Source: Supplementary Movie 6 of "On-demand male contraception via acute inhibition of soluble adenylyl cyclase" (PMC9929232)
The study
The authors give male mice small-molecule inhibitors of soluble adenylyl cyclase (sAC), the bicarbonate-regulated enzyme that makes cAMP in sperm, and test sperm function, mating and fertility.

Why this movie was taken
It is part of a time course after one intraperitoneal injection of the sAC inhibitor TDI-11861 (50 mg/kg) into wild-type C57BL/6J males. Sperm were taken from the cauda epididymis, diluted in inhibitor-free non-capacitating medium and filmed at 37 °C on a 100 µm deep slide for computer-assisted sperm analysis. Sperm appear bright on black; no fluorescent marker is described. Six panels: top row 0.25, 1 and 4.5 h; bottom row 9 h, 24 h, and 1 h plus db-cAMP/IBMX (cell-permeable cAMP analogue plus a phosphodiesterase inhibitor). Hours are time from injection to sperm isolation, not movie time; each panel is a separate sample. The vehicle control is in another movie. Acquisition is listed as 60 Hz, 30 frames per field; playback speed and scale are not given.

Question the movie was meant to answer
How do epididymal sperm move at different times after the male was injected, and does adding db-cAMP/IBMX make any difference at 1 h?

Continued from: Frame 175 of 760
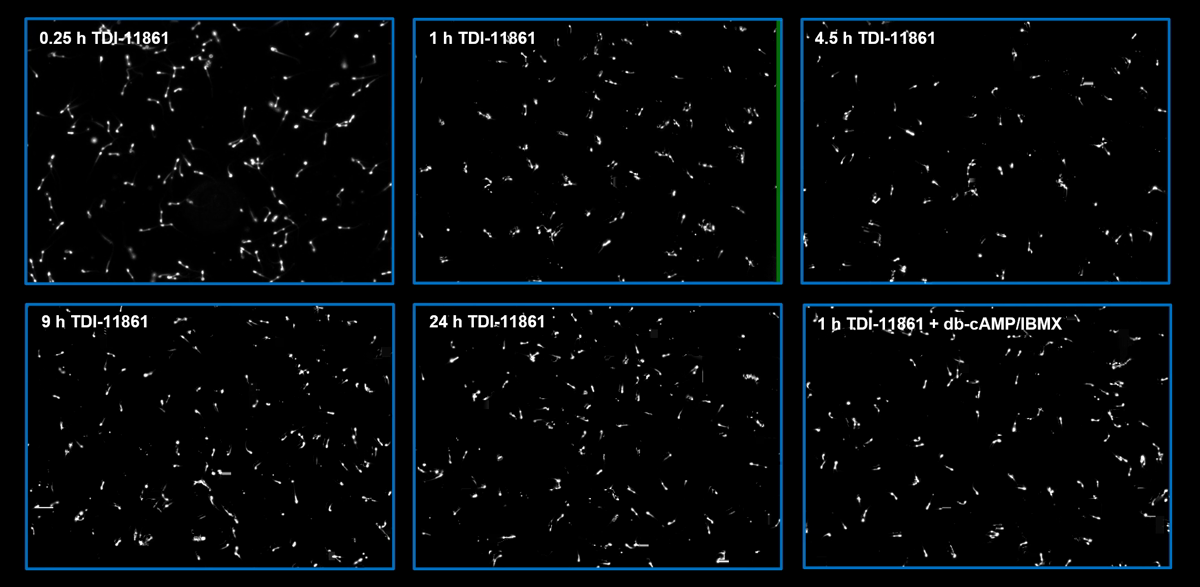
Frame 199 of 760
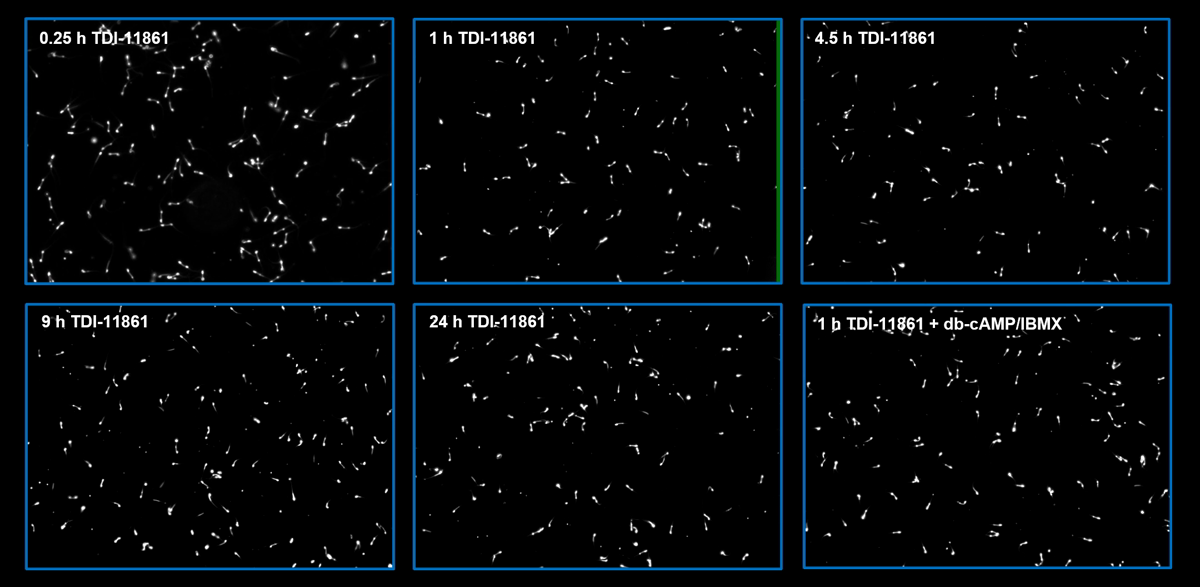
Sperm taken at 24 h still convert flagellar beating into travel, and clear outlines from about frame 183 make this easier to trust. Low in the field, an elongated bright group sprouts separate arms and by frame 199 has begun to open into distinct cells, while one sperm above it moves steadily downward and the round inert spots stay put. In the middle, a loose group keeps changing spacing and head angle. Tails are pulling cells past one another, so overlap here need not mean agglutination. The opening group repeats the one seen by frame 139, so it is a replay rather than a second encounter.

Sperm at 1 h lose their frayed edges at frame 181 as the whole field shifts together. Afterwards most cells, the ring of touching sperm included, have the same relative positions and curves, confirming that the fraying was not twitching. The branched group's arm still changes its curve slightly. The 0.25 h picture remains a held still. With db-cAMP/IBMX, many cells still reorient over short distances, so their motor remains responsive. Recovery at 4.5 and 9 h still looks mixed.

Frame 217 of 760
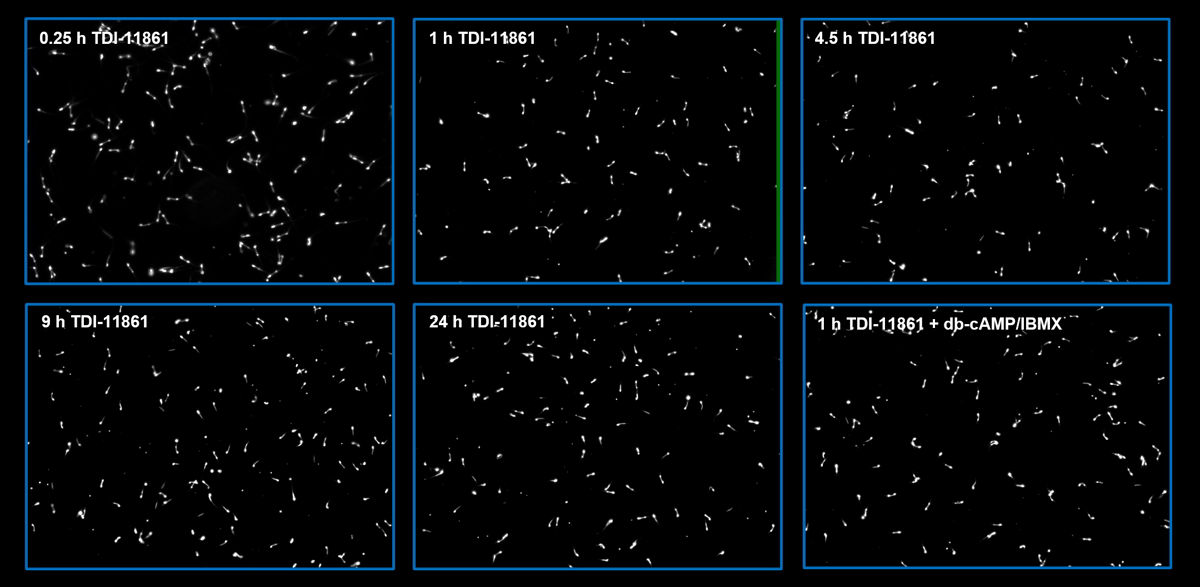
The 0.25 h sperm move again from frame 201, in the same sequence as from frame 49. Most stay put, while a minority swing in place, rock within small groups or cross attached neighbours, with almost no travel. Twitching without progression is what a low-cAMP flagellum would give, and it resembles sperm that lack sAC (PMC11855772).

Sperm at 24 h still bend and travel under their own dynein power, but this is the same swimming shown again. At frame 201 the opening group low in the field and the loose middle group vanish at once, while the large inert spot stays put. Such jumps came at frames 49, 95 and 141, 46 frames apart, and the different spacing of this one follows the extra restart at frame 153. No flagellum could carry so many cells that far in one step. After the jump, movement is gradual: one sperm works inward from the field's edge, and two below the middle come together and then part.

At 1 h most sperm keep their tail curves and positions, apart from a few slow turners and the branched group's flexing arm. With db-cAMP/IBMX, cells reorient mostly over short distances, while 4.5 and 9 h remain mixed. Replays show the block is consistent within this sampled window, but not how long it lasts in the dish.

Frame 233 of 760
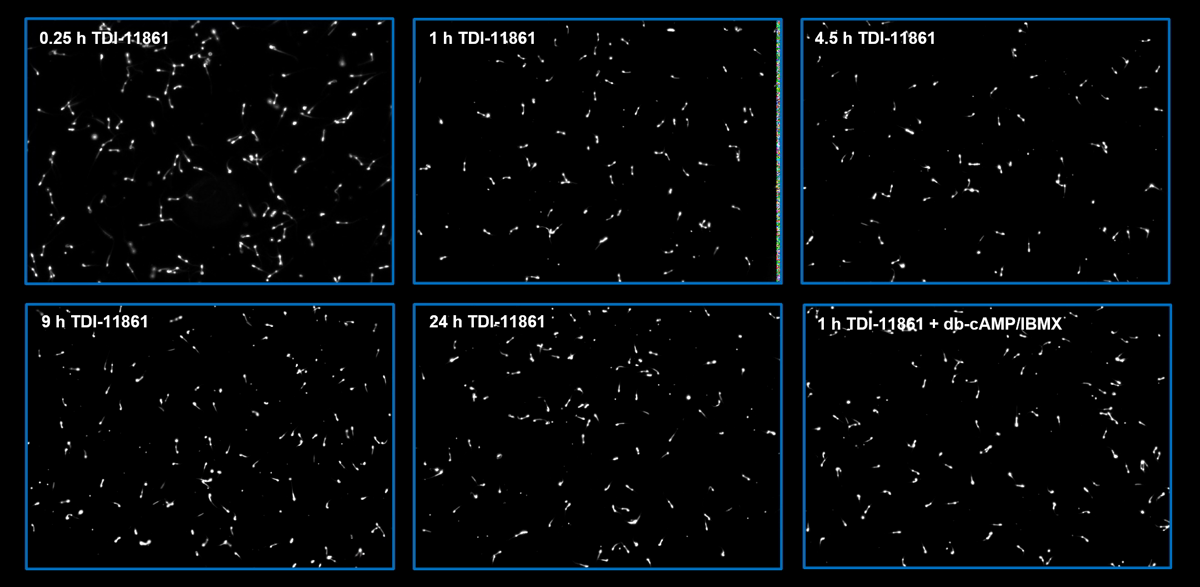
Flagella in the 24 h sperm keep pulling their cells through the medium. One sperm just below the large inert spot swings its head while moving steadily away from it, and the spot itself does not move. Low in the field, separate cells close in step by step and overlap as a curved bright group by frame 233. The same place and order of events appeared before frame 129, at the same delay after a jump. It is therefore the same chance crossing replayed, not sperm being drawn repeatedly to a spot, and it should open into separate cells again.

At 0.25 h a minority of sperm go on twitching in place until about frame 223; the picture then resets at 225 and holds still. At 1 h the ring of touching cells does not change angle or curve, but the branched group's arm arches and flattens and a few single cells turn, so the block leaves some weak bending in both samples. With db-cAMP/IBMX, many cells still reorient with little travel, which fits a usable motor whose beat becomes progress only unevenly. Some sperm at 4.5 and 9 h shift beside still neighbours, so recovery remains mixed.

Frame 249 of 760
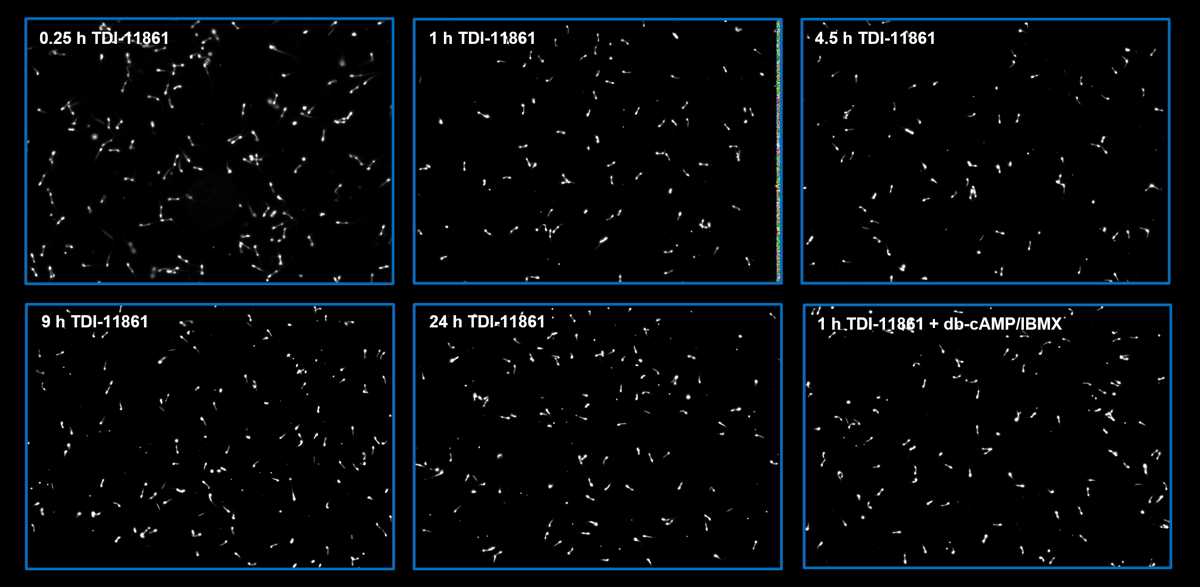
At 24 h, the sperm that met low in the field swim through one another, as predicted: their curved overlap stretches, branches and has begun to open by frames 241 to 245. Active flagella therefore carry the cells past each other, which fits a chance crossing better than agglutination. At frame 247, many cells at 24 h change arrangement at once, along with sperm in the other running samples, while the large inert spot stays put. This comes 46 frames after the last jump, so it is another replay rather than faster swimming.

Most sperm at 1 h remain fixed. However, one arm of the branched group keeps changing curve: it is nearly flat at frame 231, rises slightly and flattens again by 245, then arches most strongly at 249 after the restart. The arm belongs to a cell held by its neighbours, so its tail probably still beats weakly, perhaps on residual cAMP, without producing progression. The 0.25 h picture is held still. With db-cAMP/IBMX, many cells still reorient, which supports an intact motor.

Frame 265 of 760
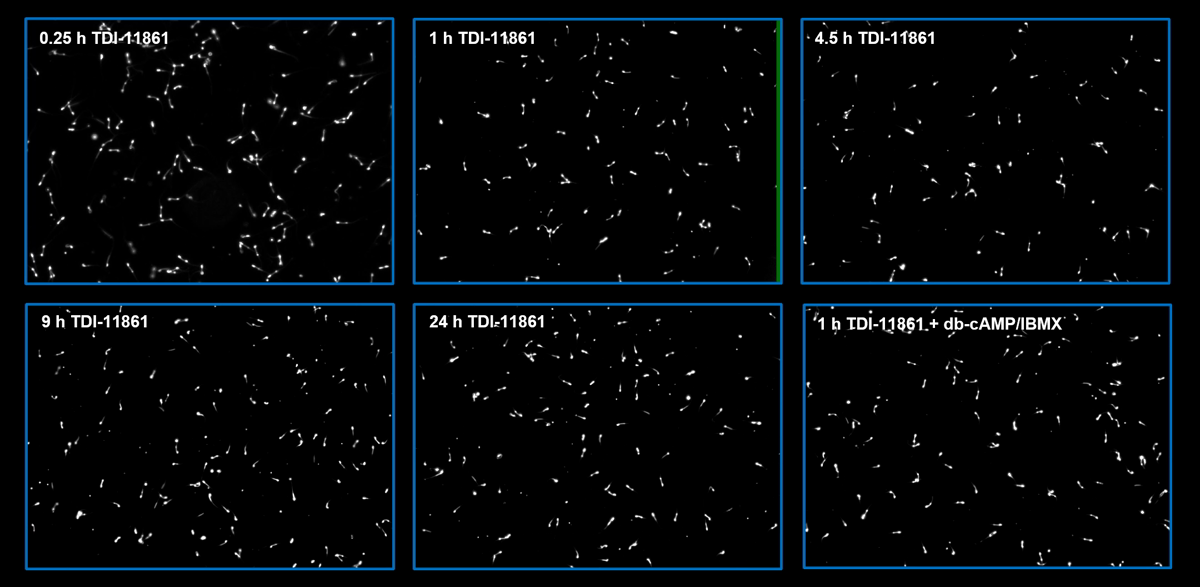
Dynein-powered beating carries 24 h sperm out of contact with one another. From the clump left of the middle, one cell stretches outward and pulls steadily away by frame 265, while its neighbours stay, so the contact is weak. Another sperm moves off from beside the large inert spot, and one works inward from the field's edge, as after the jump at frame 201. This is the same swimming replayed.

At 1 h, the branched group's arm flattens and arches repeatedly, for example flat at frame 255 and raised again at 257 and 261. It is therefore a recurrent, weak bend in a held cell rather than a single twitch. A few single 1 h sperm also turn slowly, while most keep their curves. The 0.25 h picture is held still. With db-cAMP/IBMX, cells still reorient over short distances. At 4.5 h, sperm in the central cluster shift apart beside still neighbours; 9 h also remains mixed.

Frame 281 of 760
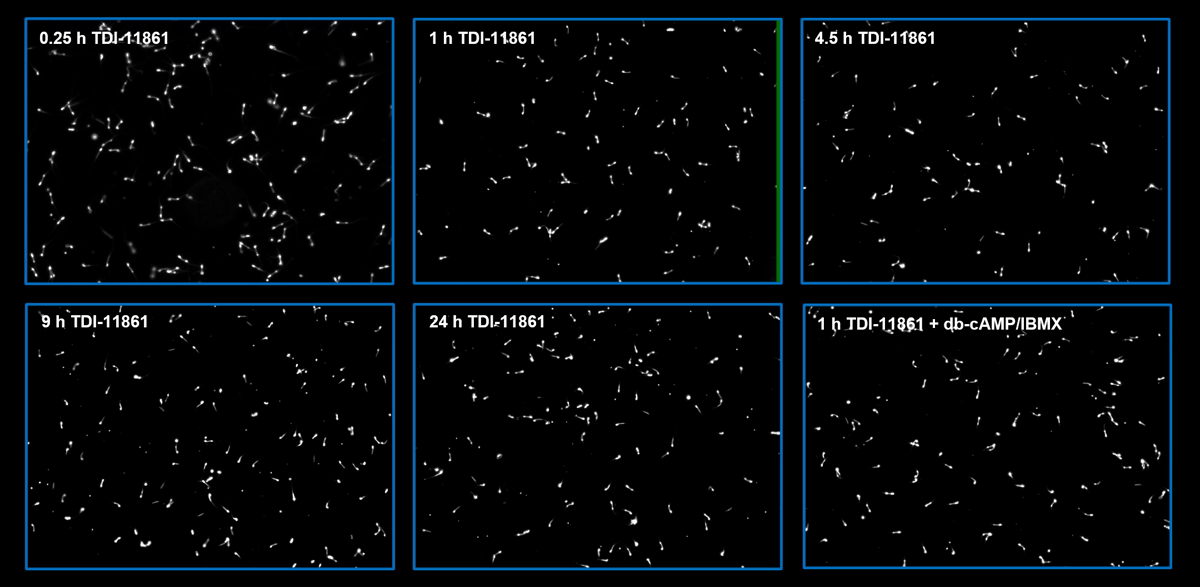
Sperm at 24 h keep swimming under dynein power, and motility is clearly uneven from cell to cell. One progresses steadily until it reaches the field's edge, and another keeps moving away from below the large inert spot. Yet a hook-tailed sperm low in the same field keeps its curve and position throughout, as does a straighter cell near the middle. These still cells could retain inhibited sAC, but cauda samples normally contain immotile or damaged sperm. The study's separate vehicle movie has a similar mix, with about half of the cells moving, so still cells at 24 h need not mean remaining inhibition.

Low in the field, cells close in again, overlapping by frame 276 and compacting by 281. This was expected at this delay after the jump, so it supports the replay reading and adds no new encounter.

At 1 h the branched group's arm continues to arch and flatten, while most other cells do not bend. The 0.25 h picture is held still. With db-cAMP/IBMX, cells still change angle over short distances. Movement at 4.5 and 9 h remains mixed.

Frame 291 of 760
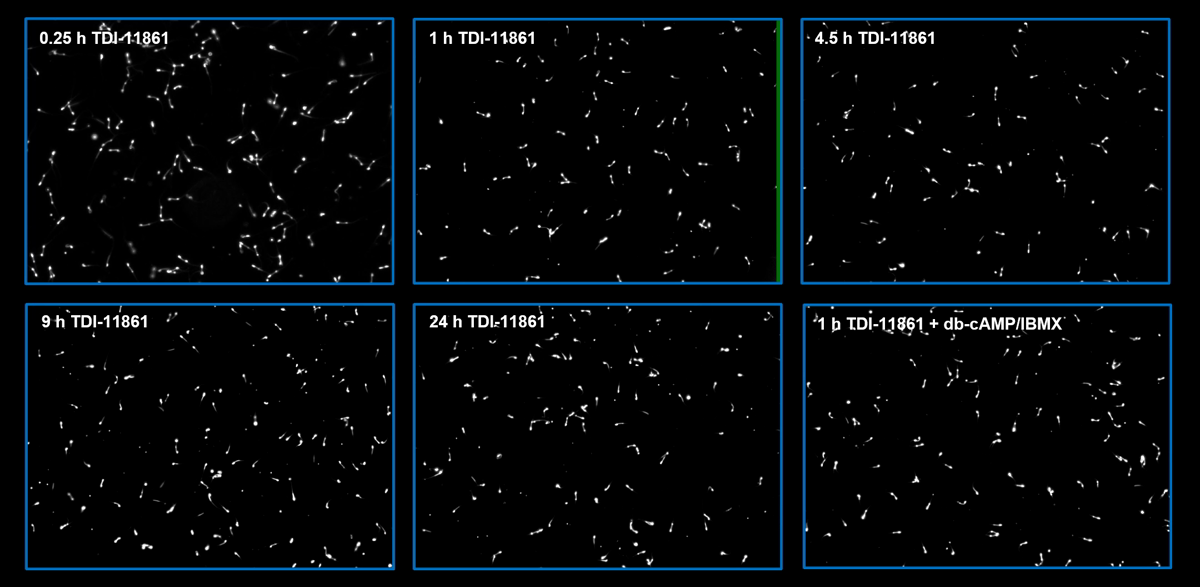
Some sperm taken at 4.5 h have flagella that beat without carrying the cell far. Right of the middle, one sperm turns from oblique to nearly level, then upright, and back to oblique by frame 291, yet stays in about the same area. Low in the field, another swings around a fixed round spot, as a tethered cell would. Left of the center, two close sperm change from a V to a U and then separate slightly, while a thick, bright rod and a small group above them hold still. Dynein is working in a subset, probably because some sAC has regained activity, but adhesion or a weak, symmetrical beat could each limit progress.

Most sperm at 1 h keep their angles and curves, apart from the branched group's flexing arm. The 0.25 h picture is held still, while db-cAMP/IBMX cells still swing. At 24 h, the low group loosens into arms, as in earlier passes, so it adds no independent evidence. At 9 h, movement remains mixed, with more cells travelling than at 4.5 h.

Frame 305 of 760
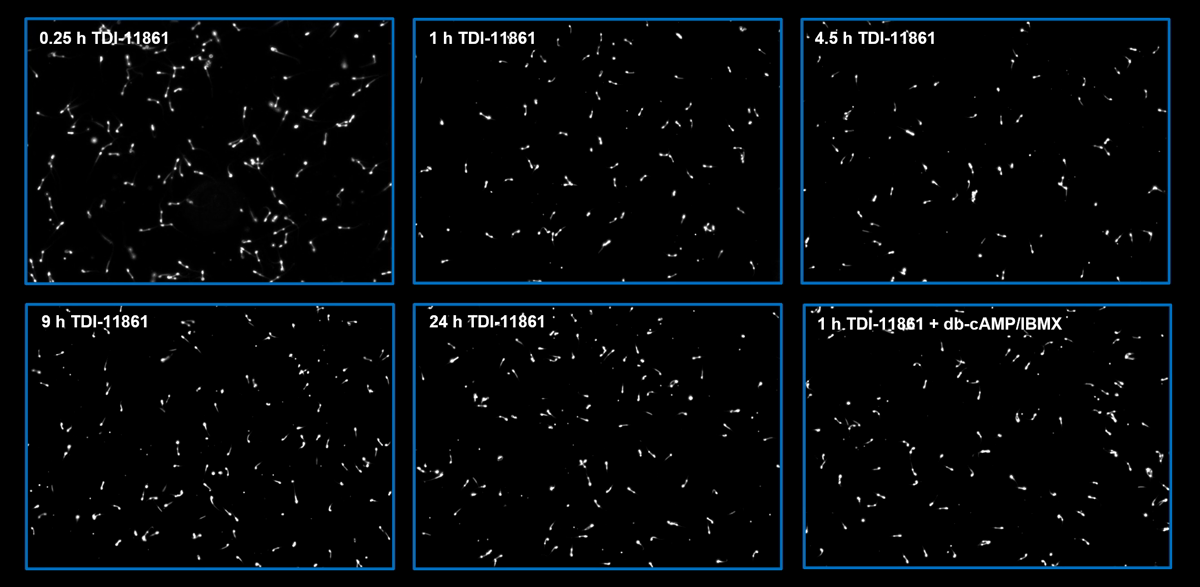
The 24 h sperm keep beating gradually, but this interval spans two sudden rearrangements and so holds only a brief stretch of continuous swimming. Many cells change place at frame 293, then change angle and spacing in small steps to frame 303, including around the large round spot, which stays put. By frame 305 the field closely matches frame 293 again, offset slightly as a whole. Flagella could not return so many independent cells to earlier positions together, so this is another replay. The jump at 293 keeps the regular 46-frame spacing; the one at 305 cuts a pass short, as at frame 153, 152 frames earlier.

A sperm pair low in the 4.5 h field also regains its frame 293 shape at 305, as expected if that recording restarts too. Most sperm at 1 h, including the ring of touching cells, keep their arrangement, consistent with a lack of sAC-derived cAMP, while the branched group's arm flattens and arches again. The 0.25 h picture is held still. With db-cAMP/IBMX, cells still reorient over short distances, while 9 h remains mixed. The earlier reading of block and bypass stands, with no new evidence on endurance.

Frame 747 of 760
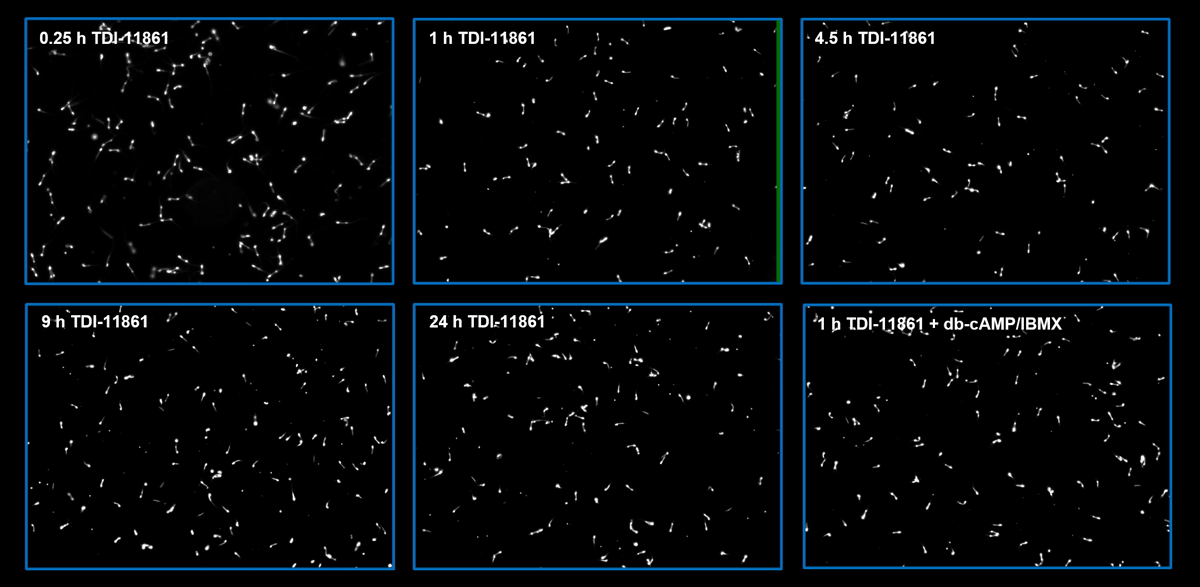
Sperm taken at 1 h still make almost no progress. The whole field, free specks and the ring of touching cells included, is offset by the same small amount from frame 305. Separate beating cells would not move in step, so this is a display offset. Within it, the branched group's arm lies flatter than at frame 305, a late stage of the weak flexing it repeats on every pass. The 0.25 h sperm run again in brief stretches, from frames 353, 505 and 657, with the same twitching in place and almost no travel, between longer periods when their picture is held still.

At 24 h, swimmers occupy new places: the X-shaped group below the middle is gone and a loose group lies in the middle, while the large inert spot and the hook-tailed sperm stay. Dynein works in many cells but not all. Cells with db-cAMP/IBMX also differ in angle and spacing, as expected of an intact motor, and 4.5 and 9 h still look mixed.

The same passes repeat every 46 frames through this gap, restarting early at frames 457 and 609, so it records no new swimming and cannot show endurance.

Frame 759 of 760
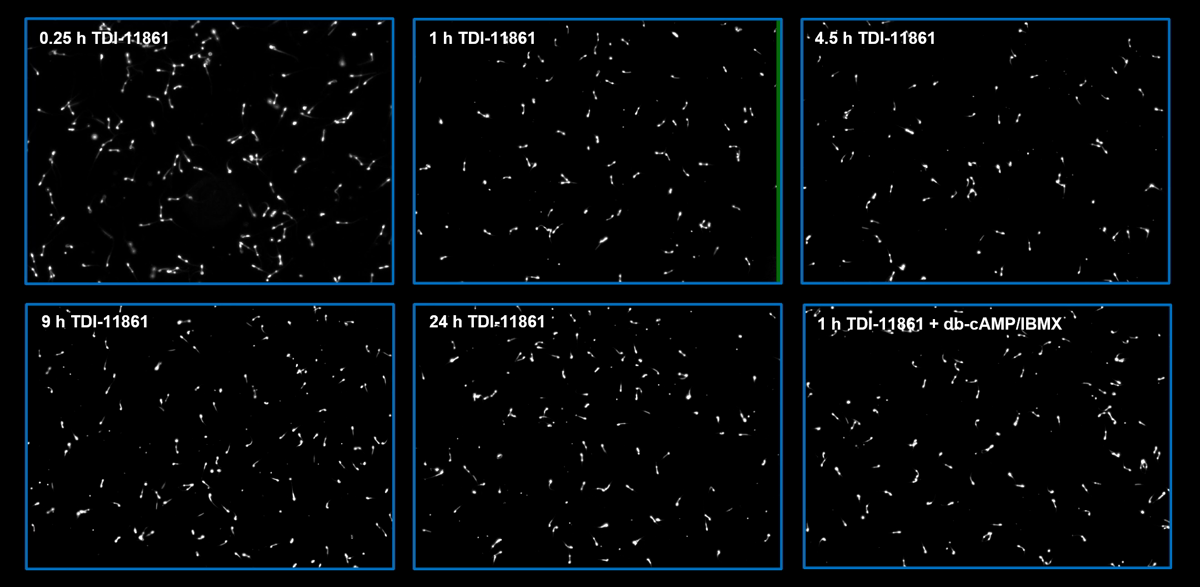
Sperm at 24 h are still swimming under dynein power as the movie ends. After one more abrupt rearrangement at frame 749, movement is gradual: one cell closes on the large inert spot until it lies against it, and the clump left of the middle stretches outward while keeping its site. This is the pass after frame 247 replayed.

At 1 h, the branched group's arm arches most at frame 751, flattens at 757 and rises again at 759, as in the earlier passes. It is a weak, repeated flexing of a held tail. Most other 1 h cells remain fixed. The 0.25 h picture is held still, so its twitching is not on show here. With db-cAMP/IBMX, cells still reorient over short distances; 4.5 and 9 h stay mixed.

The movie therefore supports an early block of progression, with residual twitching, that supplied cAMP bypasses, followed by recovery that is slight at 4.5 h, broader at 9 h and widespread at 24 h. The 24 h share of moving cells is close to that in the study's vehicle movie, which suggests near-complete recovery, though from one field of each. Slow release of TDI-11861 from sAC remains inferred.

